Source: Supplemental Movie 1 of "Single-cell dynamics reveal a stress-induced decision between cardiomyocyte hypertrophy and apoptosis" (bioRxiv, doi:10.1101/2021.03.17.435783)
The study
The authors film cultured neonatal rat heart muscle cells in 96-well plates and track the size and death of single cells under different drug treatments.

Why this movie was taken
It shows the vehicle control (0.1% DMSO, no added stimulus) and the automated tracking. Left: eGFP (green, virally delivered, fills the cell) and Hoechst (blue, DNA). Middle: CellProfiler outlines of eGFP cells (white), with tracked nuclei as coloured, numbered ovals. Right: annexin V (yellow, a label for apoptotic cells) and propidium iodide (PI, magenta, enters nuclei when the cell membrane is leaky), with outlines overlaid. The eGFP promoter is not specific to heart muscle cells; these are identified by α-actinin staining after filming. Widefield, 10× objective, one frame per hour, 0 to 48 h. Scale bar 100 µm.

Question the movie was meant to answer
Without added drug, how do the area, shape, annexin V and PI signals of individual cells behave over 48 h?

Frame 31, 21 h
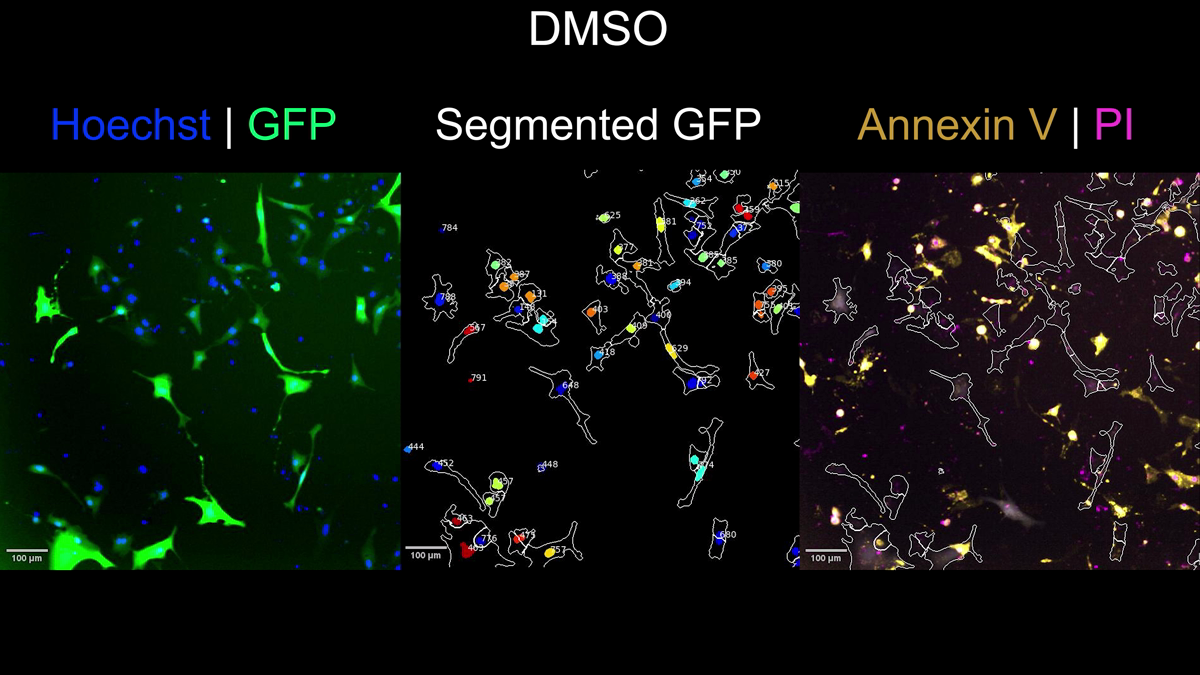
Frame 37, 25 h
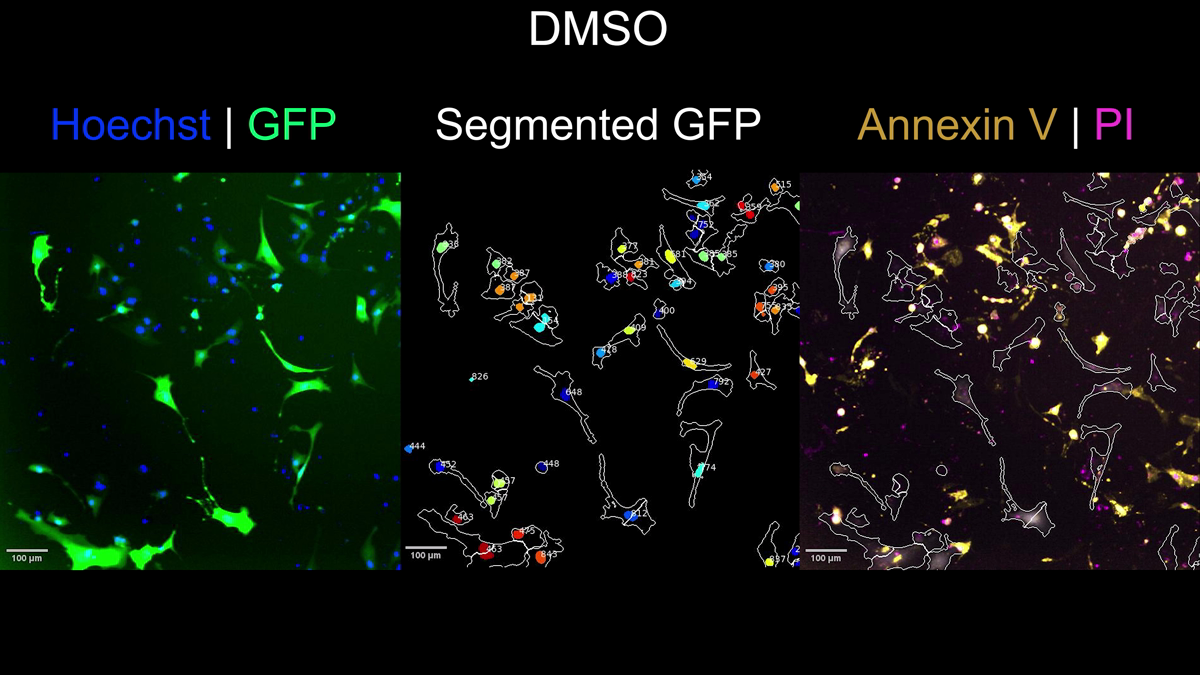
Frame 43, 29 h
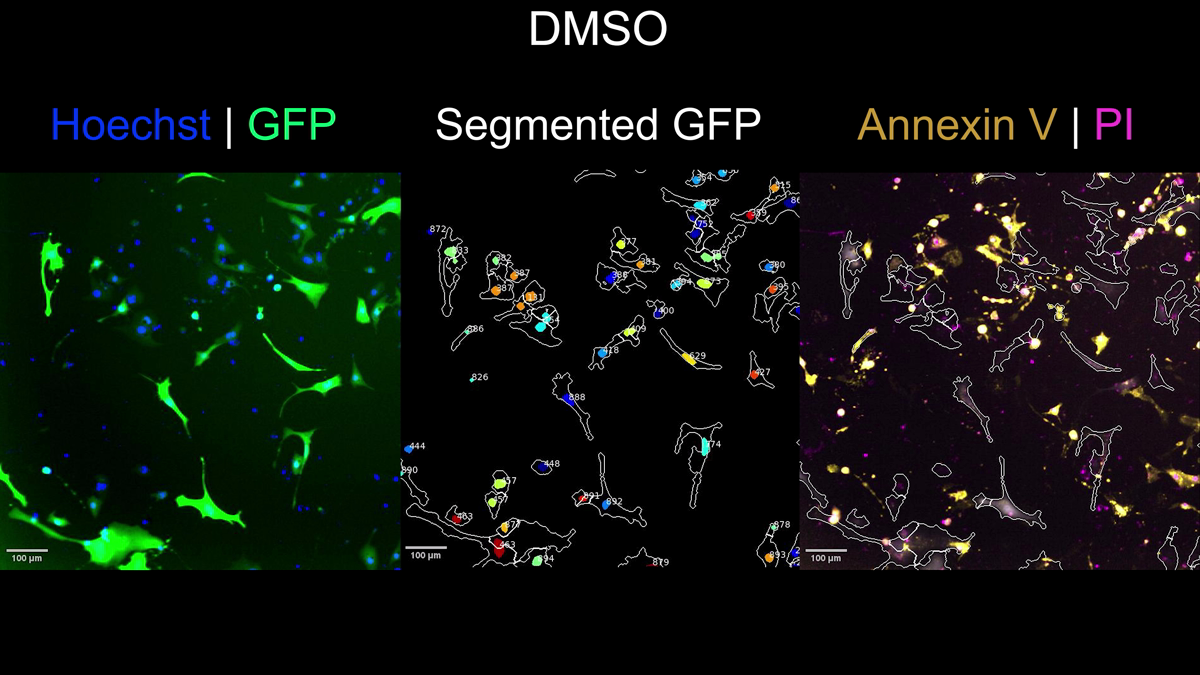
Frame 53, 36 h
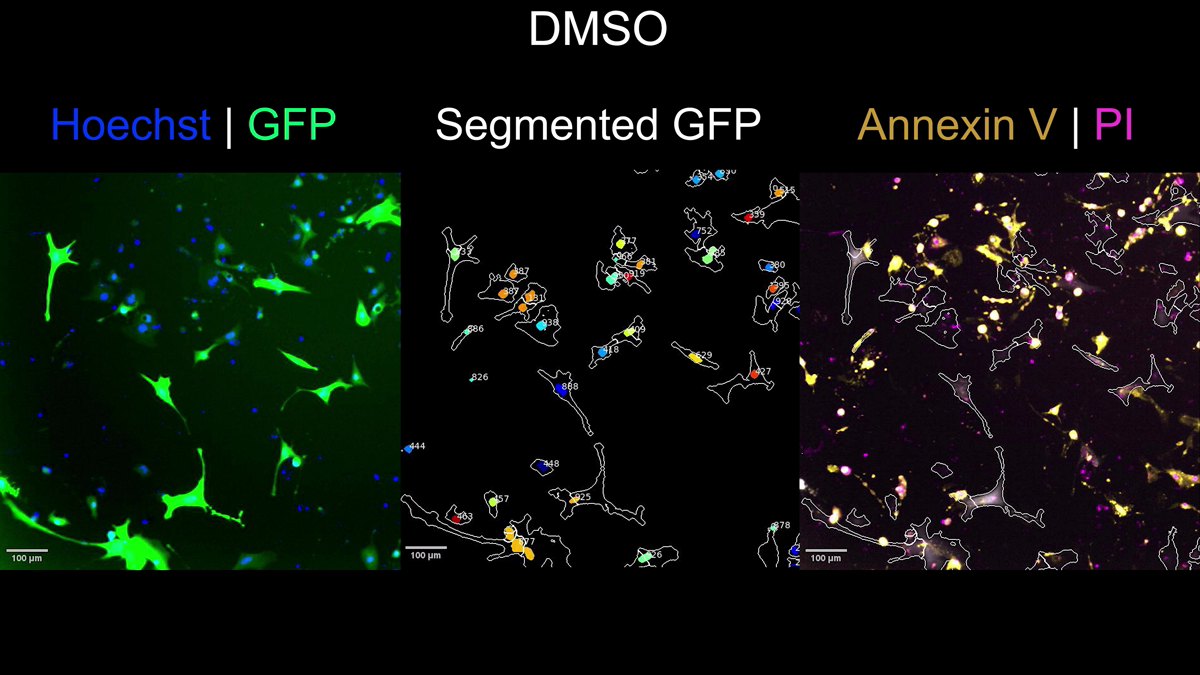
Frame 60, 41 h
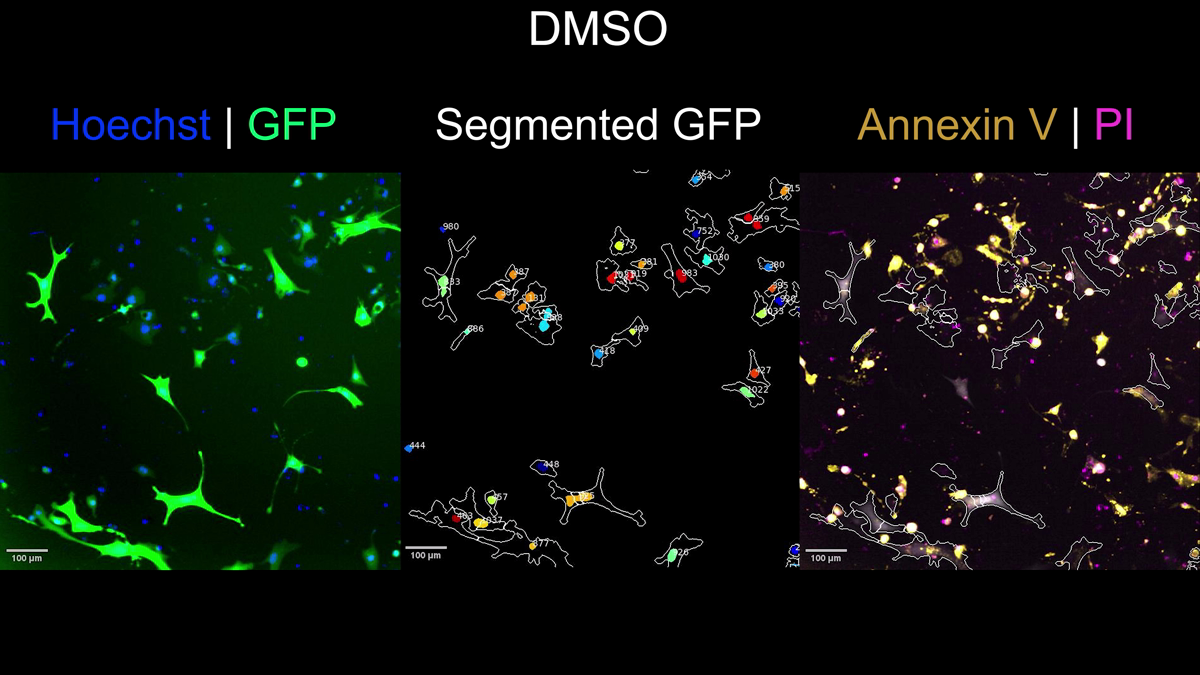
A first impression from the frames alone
Corpses of very different ages lose membrane integrity in the same few hours (about 31–34 h). Cell 382 had collapsed only a few hours earlier. Cells 403 and 400 collapsed at 22–24 h, and 394 at about 15–16 h. Even so, 382 loses eGFP and gains PI by 33 h, 394 gains annexin V and PI together by 33 h, and 403 and 400 drop sharply in eGFP between 31 and 34 h. Cell 452 also dims between 29 and 35 h. If each corpse leaked after its own intrinsic delay, deaths spread over 15 h should not leak together, while bright living cells keep their eGFP through the same window. A shared trigger is possible: medium or temperature disturbance, mechanical agitation, or accumulating lytic factors. With so few cells, chance remains possible. The coincidence and the cause are inferences; the individual losses are seen.

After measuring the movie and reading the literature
Dead heart cells' joint leakage: not beyond chance
Seven collapsed heart cells really do become leaky between about 29 and 34 h of an untreated film, but most had shown the early death marker for only a few hours, two hourly images are repeats just there, and counting leaks over the whole field (12 of 52 in that window) does not separate the grouping from chance.

The claim that matters, a common trigger, could not be tested directly: no replicate DMSO field or plate log is available, and the indirect tests do not support it.

When a heart cell dies by apoptosis in a dish and nothing eats it, its corpse holds an intact membrane for a while and then bursts. Here that shows as abrupt loss of eGFP with entry of propidium iodide (PI). The first reader saw corpses of supposedly very different ages burst together.

The bursts are seen: 7 of 7 examined bodies gain PI between displayed hours 29 and 34, with a matching eGFP fall in five. Background and unsaturated live cells stay flat, so the display did not change.

The ages are weaker. By annexin V, the early marker, ages at leakage are 0 h (382), 2-7 h (five bodies) and 10 h (876). Cell 394 rounded at about 16 h but stayed annexin-low until about 25 h. Across the field, 7 of 12 window events leaked within 3 h of annexin. Against me, the seven bodies' annexin onsets span 12 h while their PI onsets span 3 h; but they were picked for leaking together.

The film flatters the coincidence: hours 30 and 32 repeat 29 and 31 in all panels. If real hours are missing, four hours appear as two steps.

Counting all compact PI onsets, 12 of 52 fall in the five-hour window, with 6-7 expected. That is nominally unusual for a fixed window (P = 0.015-0.038), but the window was chosen after looking; any five-hour window does as well with P = 0.30-0.61, and 0.82-0.93 at stricter thresholds. Shuffling lags among annexin onsets gives 0.015 fixed, 0.24 for any window; lags inside and outside do not differ (P = 0.71), nor are the bodies neighbours. Hour 42 alone holds 6 of 52. These tests have low power: they fail to show a trigger and do not prove chance.

None of the 4 other movies has a clear burst confined to these hours, though 10 µM ISO has 9 of 80 at 33 h, untested. The paper's DMSO curve from six wells is smooth here (Figure 1F), but could dilute a one-well event. Figures 3-6 and S1, S2, S5-S8 were not opened.

I judge ordinary secondary necrosis with coincident timing likeliest (about 70%). A variable annexin-to-PI delay is plotted in the source paper and reported in PMC5003484, so nothing new is established. A shared trigger remains possible (about 10-13%). The practical result is a caution: single-hour timings near 30 and 32 h in this movie are unreliable.

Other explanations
1. Shared trigger in the well (medium, temperature, agitation, lytic factors): about 13%. For: the fixed-window excess, the PI span narrower than the annexin span in seven picked bodies, repeated frames at 30 and 32 h that could mark an acquisition fault, the 33-h peak in 10 µM ISO. Against: any-window P 0.24-0.93; no drift, background or live-cell step; other movies repeat different hours (9, 16, 8, 10), which fits file handling better than a plate-wide fault (inference). A one-well event would be diluted in the pooled curve, so it is not excluded.
2. Delay not fixed by rounding: about 10%. The first reader dated death by collapse; 394 rounded about 16 h and leaked at 33 h, with annexin low until about 25 h. One cell of seven, so collapse age may still matter in others.
3. Frame repeats alone: about 5%. They compress timing but do not create the losses; whether real hours are missing or frames were padded is unknown.
4. Display or illumination artefact: about 2%. Live cells and background are flat.

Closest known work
Nearest opened: PMC5003484 (passages). Single cells under nanoparticles; annexin-type (pSIVA) and PI onsets correlate at 0.96, the delay is about 100-300 min for early deaths and almost none for late ones. Same: variable, often short annexin-to-PI delay and broad onset times. Differs: cell type and stimulus; no synchronous leakage in the passages read.
PMC10657445 (opened, a check, passages): uncleared apoptotic cells lose membrane integrity over time (secondary necrosis), with NINJ1 and GSDME contributing. Same process; synchrony not addressed in the passages read.
PMC8720079 (not opened, abstract): GSDME in secondary necrosis of L929sAhFas cells. PMC5261025 (not opened, abstract): kinetic annexin V imaging.
The source preprint itself plots the lag and the eGFP drop. Left as new: nothing established; only an unproven grouping in one field.

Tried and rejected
Display or illumination step: flat background and live cells. Stage drift: 0.4 px or less at the sampled frames after the first. Panel lag: no consistent offset, though the left panel at displayed hour 5 repeats hour 4. Spatial spread: not detected. Four-hour window: 7 of 52, fixed-window P 0.18-0.30. Plate-wide failure at hours 30 and 32: not seen in 4 of 4 other movies. Two first-guess positions for 452 were wrong and not used; 452 is at 46,469. Census events beyond the seven examined bodies were not each checked by eye, and some may be debris. Corrected on review: annexin onsets at 22-29 h number 18 of 65, not 17, about 12 being expected if even; the further 10 of 65 at 31-34 h and 8 at 42 h mean the earlier group alone does not explain the PI group.

